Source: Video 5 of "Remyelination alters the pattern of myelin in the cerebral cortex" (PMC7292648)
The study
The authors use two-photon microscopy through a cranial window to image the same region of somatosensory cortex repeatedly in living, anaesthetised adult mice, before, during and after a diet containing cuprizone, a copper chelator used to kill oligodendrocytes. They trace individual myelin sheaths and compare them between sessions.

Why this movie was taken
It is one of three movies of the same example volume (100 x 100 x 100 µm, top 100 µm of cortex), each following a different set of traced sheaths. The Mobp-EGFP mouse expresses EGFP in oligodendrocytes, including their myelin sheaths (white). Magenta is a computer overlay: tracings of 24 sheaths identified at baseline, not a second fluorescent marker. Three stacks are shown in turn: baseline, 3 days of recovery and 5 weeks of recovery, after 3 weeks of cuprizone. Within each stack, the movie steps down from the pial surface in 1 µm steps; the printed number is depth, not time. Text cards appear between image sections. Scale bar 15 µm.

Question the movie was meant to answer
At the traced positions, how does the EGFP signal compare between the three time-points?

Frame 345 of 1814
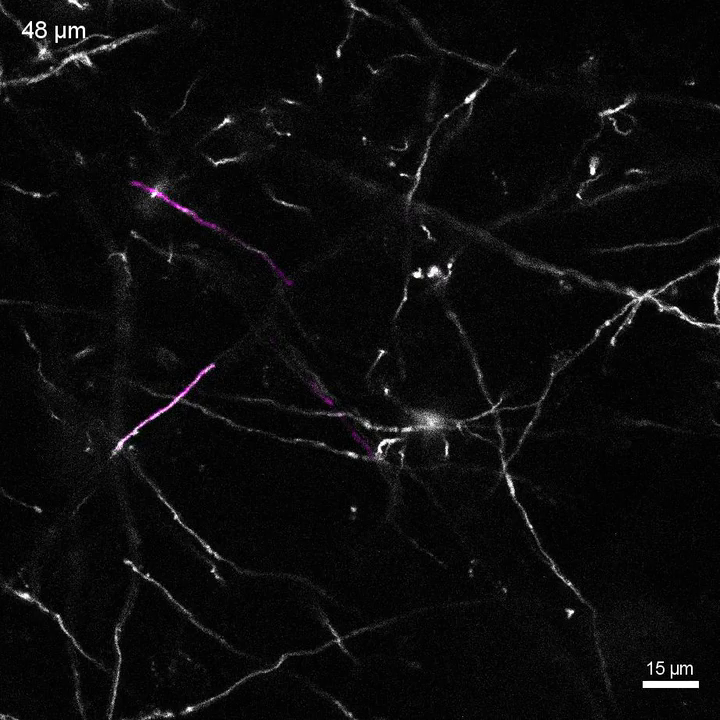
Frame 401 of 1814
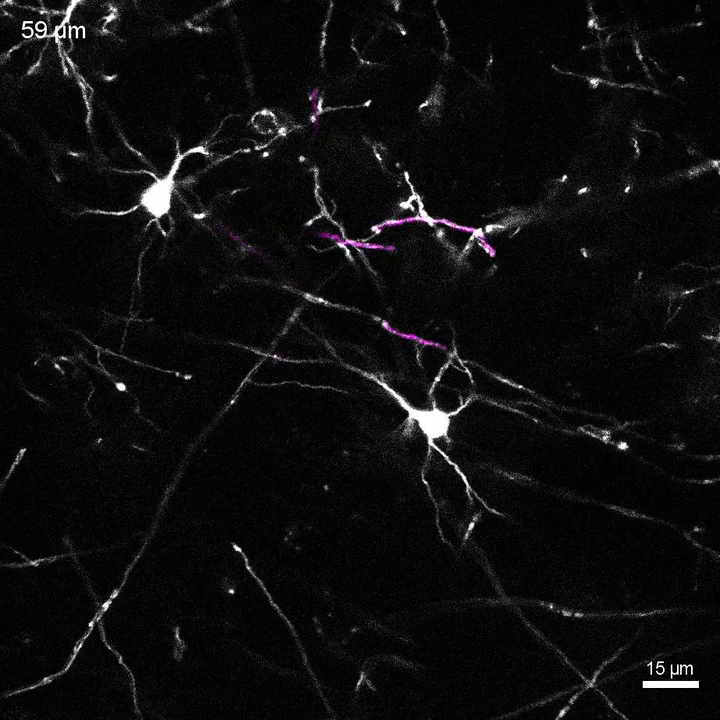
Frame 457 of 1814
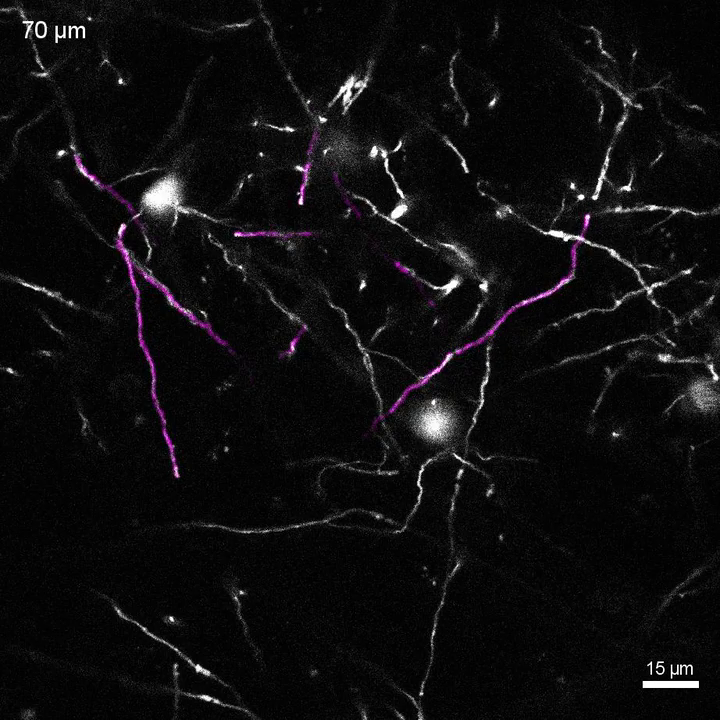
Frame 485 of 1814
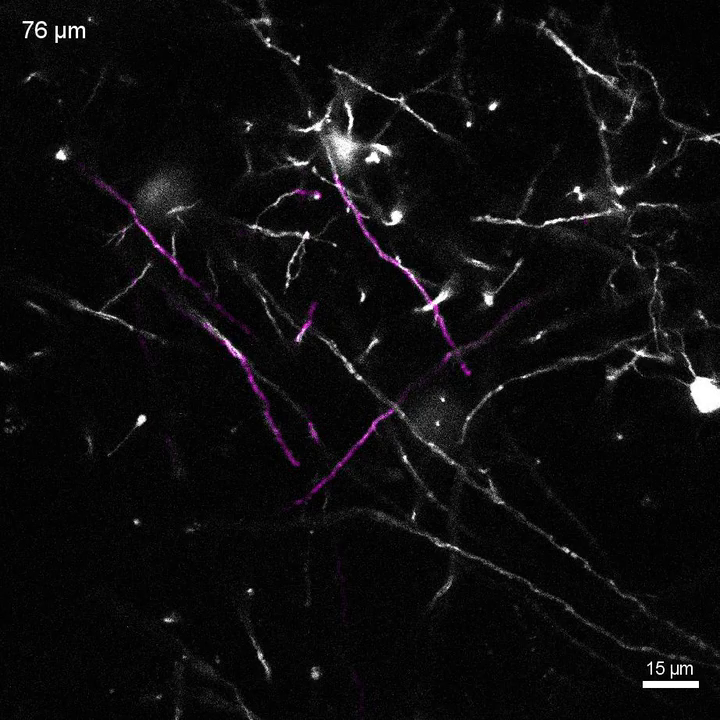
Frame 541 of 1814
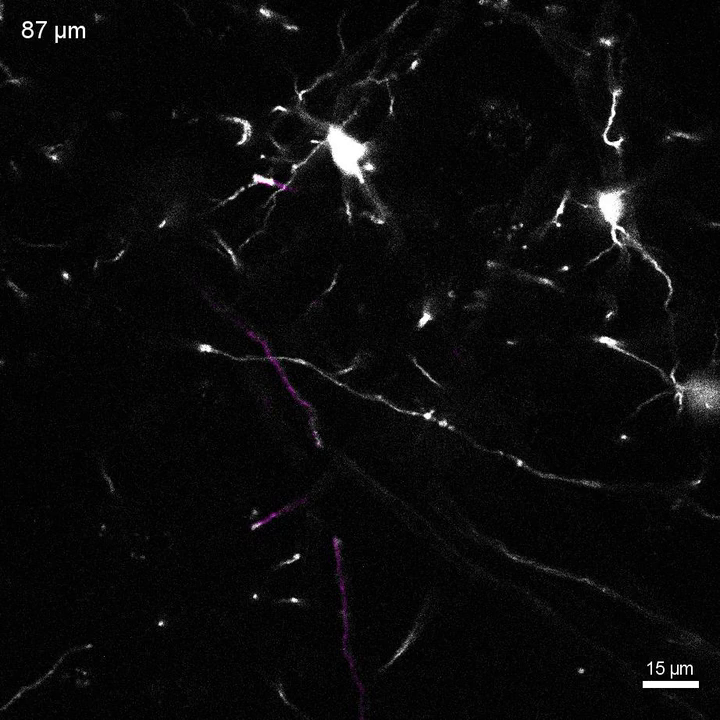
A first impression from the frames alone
A Y-shaped myelin junction keeps the same place through demyelination and repair, but its traced arm stays bare. At baseline the short traced sheath meets two untraced EGFP fibres at a fork. At 3 days the two untraced arms are present and the traced arm is bare. At 5 weeks the fork is still there and the traced arm is still largely empty. If this is an axon branch point, two branches kept or regained myelin while the third lost it for good. The parent axon would then be alive, and the choice would be made per branch. At 3 days a process from the new, bright oligodendrocyte also descends to near the bare arm, so lack of access is a weak explanation. The fork positions are seen in the frames. Calling it one branching axon is inference, because it could be oligodendrocyte processes or crossing fibres.

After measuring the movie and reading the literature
Apparent myelin fork is a chance contact
What looks like one branching nerve fibre losing myelin on a single branch is, in this one example, better explained as a short separate myelin segment touching a neighbouring sheath: the short piece was lost, while the neighbour was rebuilt.

The first reader saw a Y of myelin about 40 um below the pia, present before, just after and five weeks after cuprizone, with its traced arm empty at both later times. The proposal was a branching axon that regains myelin on two branches and loses it on the third. This is one fork in one mouse, and no axon is labelled, so the proposal cannot be tested directly.

The empty arm is real. EGFP along its baseline course falls from 172 to 7.7 and 8.8, the local background, and no local shift recovers it. Two other movies of the same stacks with other sheaths painted show the same emptiness.

The branch is poorly supported. At baseline the arm is about 19 um long with a blind swelling at its upper end. Its lower end does not stop at the fork: it brightens steadily into a bulb centred near 45 um, whereas the path from it into the neighbouring sheath crosses dimmer valleys. At five weeks the neighbour is continuous at the fork (dip ratio 0.98), and nearly so at three days (0.86). Against this reading, at baseline the neighbour dims to about half some 6 um on either side of the fork; nodes there, and so a branch, are not excluded.

The persistence of the Y is partly an illusion. At three days and five weeks the third limb is a process arriving from the side of a soma absent at baseline; it meets the sheath close to the old contact but takes another route. I could not prove by tracing that it belongs to that cell. A second fibre crossing slightly deeper adds to the forked look. The other limbs were not simply spared: Video 7's 'lost, then replaced' tracing covers all 21 points sampled through the fork.

The paper already gives the arm's fate. Figure 6C draws it among sheaths not replaced, with no neighbour, and the text says replaced sheaths mostly had neighbours. Figure 3-supplement 1 shows processes joining sheaths at any point. Snaidero and colleagues report the same bias after killing single oligodendrocytes.

I put 78% on an isolated sheath touching a replaced one, 15% on the arm having been a cell process, and 5% on a branching axon. Why this arm was not replaced is untested. The outcome fits the paper's general rule and adds nothing shown beyond it.

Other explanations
1. The arm was a cytoplasmic process or side extension of a baseline oligodendrocyte, not a sheath (0.15). For: very short against the 62.6-72.3 um mean, bright, a thin side twig at z38-41, and at recovery a real process meets the sheath nearly at the same point. Against: two swollen ends with no visible route to a soma; the authors traced it as a sheath.
2. A branching axon whose third branch alone stayed bare (0.05). For: limbs touch in plane; baseline dips lie either side of the fork, which a branch point could give. Against: the arm runs past the sheath to its own deeper bulb; the sheath is continuous at the fork later.
3. Overlay, registration or focus artefact (0.02). The fork shifts by up to about 9 px between sessions, but shift search and three overlays of the same stacks do not restore the arm.
The reader's argument that a new process reaching the arm rules out lack of access is weak: that process ends on the neighbouring sheath and does not follow the arm.

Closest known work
PMC7292648 (source, opened): same arm and same neighbour, with fates plotted; no branch claim.
PMC7525521 (Snaidero 2020, opened by passage): nearest outside result. After single-oligodendrocyte laser ablation, continuous internodes are >90% replaced and isolated ones <30%. Same direction as here; differs in the lesion.
PMC8346564 (Call and Bergles 2021, opened by passage): labelled PV and VM axons through cuprizone and recovery; pattern along single axons changes, average cover is restored. Has the axon label missing here; passages read do not score opposite fates at one branch point.
PMC6927753 (Stedehouder 2019, opened by passage): about 84% of PV internode borders lie within 5 um of a branch point. Normal myelination, not repair.
Left as new: nothing shown; only the untested branch idea.

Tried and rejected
Shift search for a displaced arm: none coherent. Minimum-cost tracing from the new soma to the fork with random-target control: not discriminating, discarded. Node search along the NW-to-S sheath: baseline result adverse and kept in the report. Field width of 100 um: rejected for the scale bar and Figure 6C. A survey of all 24 lost tracings for contacts with replaced sheaths was not done, so no rate of such contacts is given.

